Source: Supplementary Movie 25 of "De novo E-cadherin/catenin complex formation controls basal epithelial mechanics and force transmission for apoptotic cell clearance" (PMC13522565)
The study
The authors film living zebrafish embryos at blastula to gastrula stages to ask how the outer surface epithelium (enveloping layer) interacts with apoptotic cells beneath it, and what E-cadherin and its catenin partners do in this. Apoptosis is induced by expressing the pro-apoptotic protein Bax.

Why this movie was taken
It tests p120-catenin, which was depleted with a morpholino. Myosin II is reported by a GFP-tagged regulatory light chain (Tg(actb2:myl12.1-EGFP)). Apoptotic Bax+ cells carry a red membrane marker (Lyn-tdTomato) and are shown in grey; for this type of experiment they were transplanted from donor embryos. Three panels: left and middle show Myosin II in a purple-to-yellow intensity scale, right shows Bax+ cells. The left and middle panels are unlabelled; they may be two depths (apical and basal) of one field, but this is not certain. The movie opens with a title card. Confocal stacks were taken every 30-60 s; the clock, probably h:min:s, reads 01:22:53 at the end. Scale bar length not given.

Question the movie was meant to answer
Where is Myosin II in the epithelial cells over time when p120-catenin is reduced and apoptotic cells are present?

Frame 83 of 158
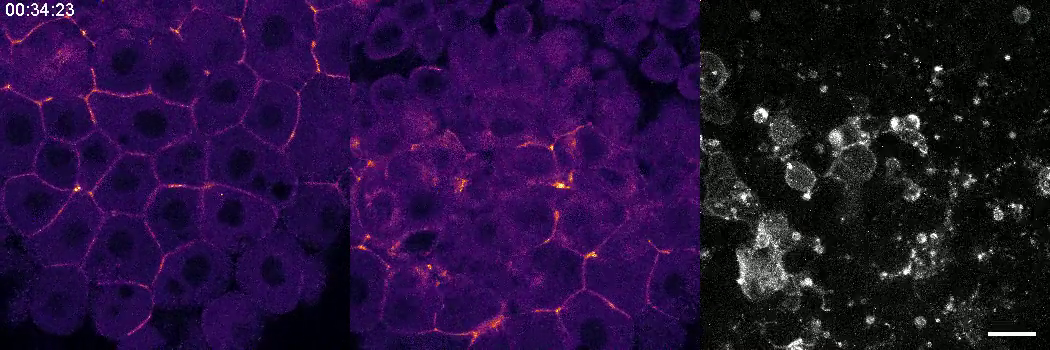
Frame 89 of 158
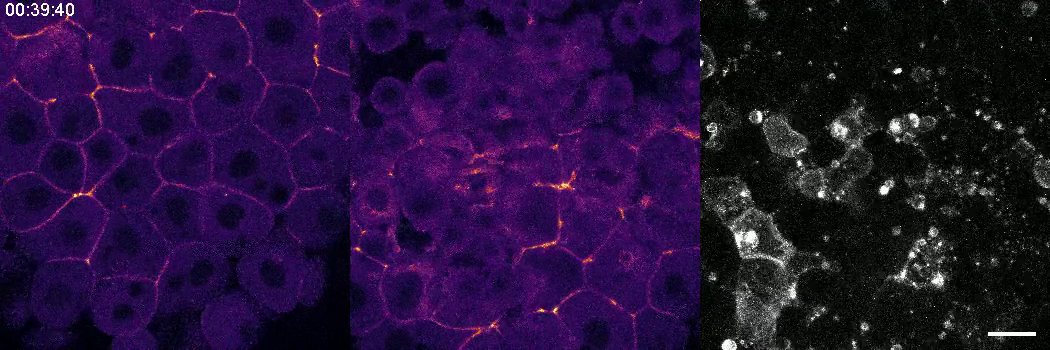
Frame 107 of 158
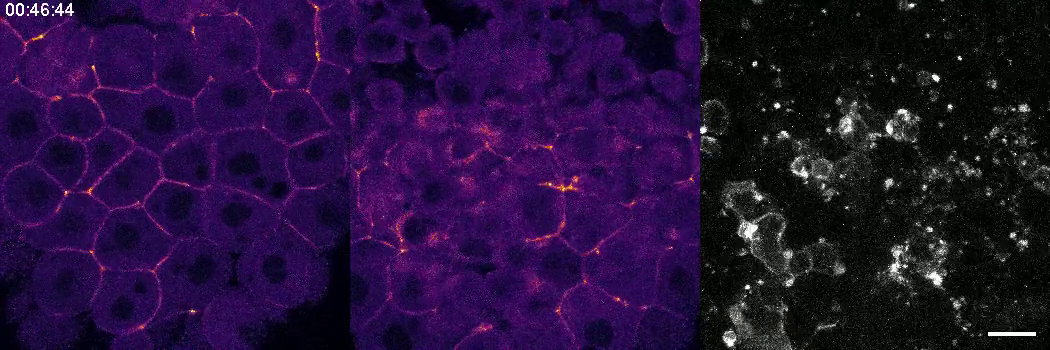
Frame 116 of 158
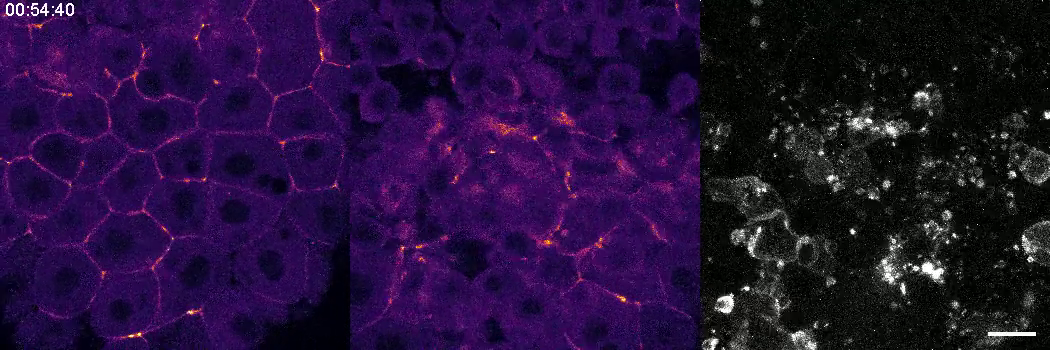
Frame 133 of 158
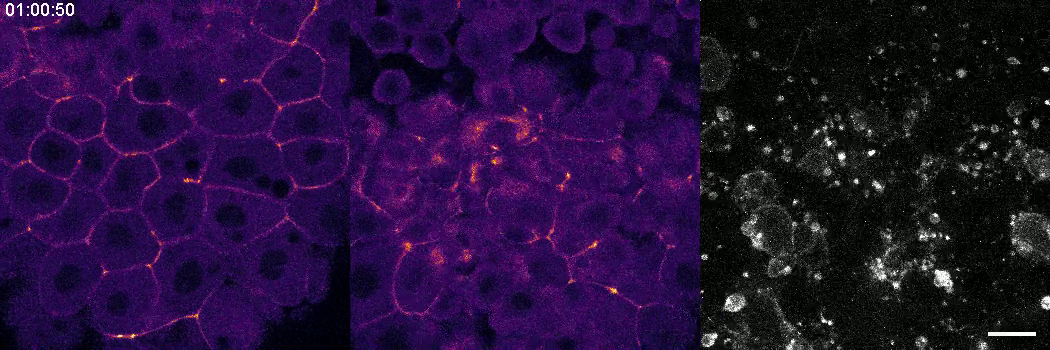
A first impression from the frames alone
A cell-sized, stationary cluster of many Bax+ bodies persists for about 50 minutes with little Myosin II over it. Seen: from about 00:32 a granular group of small Bax+ bodies occupies roughly one cell's area. It stays near the same place to 01:22:53 while other Bax+ fragments scatter or move. Unlike the upper fragment field, it is seldom covered by the strong basal Myosin II patches; mainly ordinary junctional strands run near it. My notes do not explain it. Inference: the bodies may already be inside one phagocyte as a set of phagosomes, with Myosin II needed only during capture. Alternatively, one donor cell has fragmented in place, or debris is trapped in an extracellular pocket. If internal, some uptake succeeds despite p120-catenin depletion, and loss of Myosin II cover marks completed cargo.

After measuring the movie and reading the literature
Dying-cell debris lingers, then spreads, under surface cells
In one fish embryo depleted of p120-catenin, a clump of dying-cell fragments stays near the same place beneath two or three surface cells for about fifty minutes and slowly comes apart, with no sign that one surface cell holds all of it.

When a cell dies under the zebrafish surface epithelium, neighbouring epithelial cells normally swallow the pieces with a short-lived burst of Myosin II. The first reader noticed a cell-sized group of fragments in a p120-catenin-depleted embryo, lasting about 50 minutes with little Myosin over it, and suggested it might sit inside one phagocyte. No z-section, deep-cell outline or phagosome marker is available here, so inside or outside cannot be decided directly. Everything below concerns one cluster in one embryo.

The group is real. It emerges from chains of Bax+ material and is compact and granular from about 30 to 45 minutes, roughly 25 um across. It does not persist as one object: it then opens into three parts, its spread rises from about 24 to 35 pixels and the largest piece more than halves.

Low Myosin is true only by comparison. The lower window has less strong Myosin than the upper field in 49 of 55 frames, but this was so before the cluster formed, and a field of larger donor cells has less still. Later, Myosin spots and a ring touch the debris. Low Myosin therefore does not mark finished uptake.

In 17 of 17 frames tested in the compact phase, the main piece projects under at least two epithelial cells, with at most 70% under one. That argues against a single epithelial phagocyte holding it all. Control holes strongly exclude GFP (mean ratios 0.54-0.70), whereas cluster bodies are dark in cross-section no more often than random positions (16 of 162 measurements, against 12.9%). Against this reading, bodies in the basal plane are dark slightly more often than chance (15 of 162, against 4.4%), and the Bax panel probably lies deeper than the epithelial plane. A few swallowed bodies, or uptake by a deep cell, remain possible.

My best reading, inferred, is uncleared debris from one or a few donor cells left beneath several epithelial cells. The paper already reports impaired clearance, lost epithelial arms and restricted target dispersal after p120-catenin depletion (Supplementary Fig. 8G-L), although it stresses large rather than small remaining targets. Supplementary Fig. 8F prints this field without marking the cluster. Granular debris also remains in the control at one hour (Supplementary Fig. 6D), so persistence alone cannot be credited to the depletion. What is left as new is one undescribed example, of low interest.

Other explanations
1. One epithelial phagocyte holds the whole group (about 5%). For: 50-70% of signal projects onto one cell, partly around its nucleus. Against: 17 of 17 frames straddle outlines; later separation. Uptake of a minority of bodies is more likely than this and is not excluded.
2. One deep cell holds the compact group (about 10%). For: deep outlines unseen. Against: about 25 um across, and it comes apart; not excluded before frame 107.
3. A still-connected blebbing donor cell throughout (about 10%). For: stalk, haze and rounded outline at frames 81-87. Against: later separation; very plausible as the origin.
4. Low Myosin marks completed uptake (about 3%). Against: the difference predates the group, larger uningested donor cells also have low cover, and Myosin later touches the debris.
5. Focus or drift artefact (about 2%). Late plane changes alter the Myosin outlines, but bodies are followed across many frames.

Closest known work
PMC13522565 (opened) is the nearest: same movie, same condition, reports impaired clearance and restricted target dispersal, and Myosin loss after uptake in controls. Left over: one undescribed debris group and its gradual loosening, which adds no mechanism. Only openings seen in searches, not opened: PMC5712531 (non-professional phagocytes, fly ovary), PMC8085119 (mouse blastocyst cells engulf apoptotic neighbours), PMC5192218 (p120 and RhoA in cytokinesis). The earlier epithelial-arm paper (ref. 8) was searched for and not found.

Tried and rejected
One stable object: rejected by Rg and component size. Myosin loss tied to cluster formation: rejected, the difference predates it. Distinct Myosin exclusion at bodies: on-body 50.4, annulus 52.5, shifted null 50.8, sd 2.4, no effect. Bright right body as an epithelial vacuole: dark spot does not follow it. Late watershed outlines (113-117, 134-137) were ragged and dropped. Result against me: basal dark bodies 9.3% against 4.4% at random.

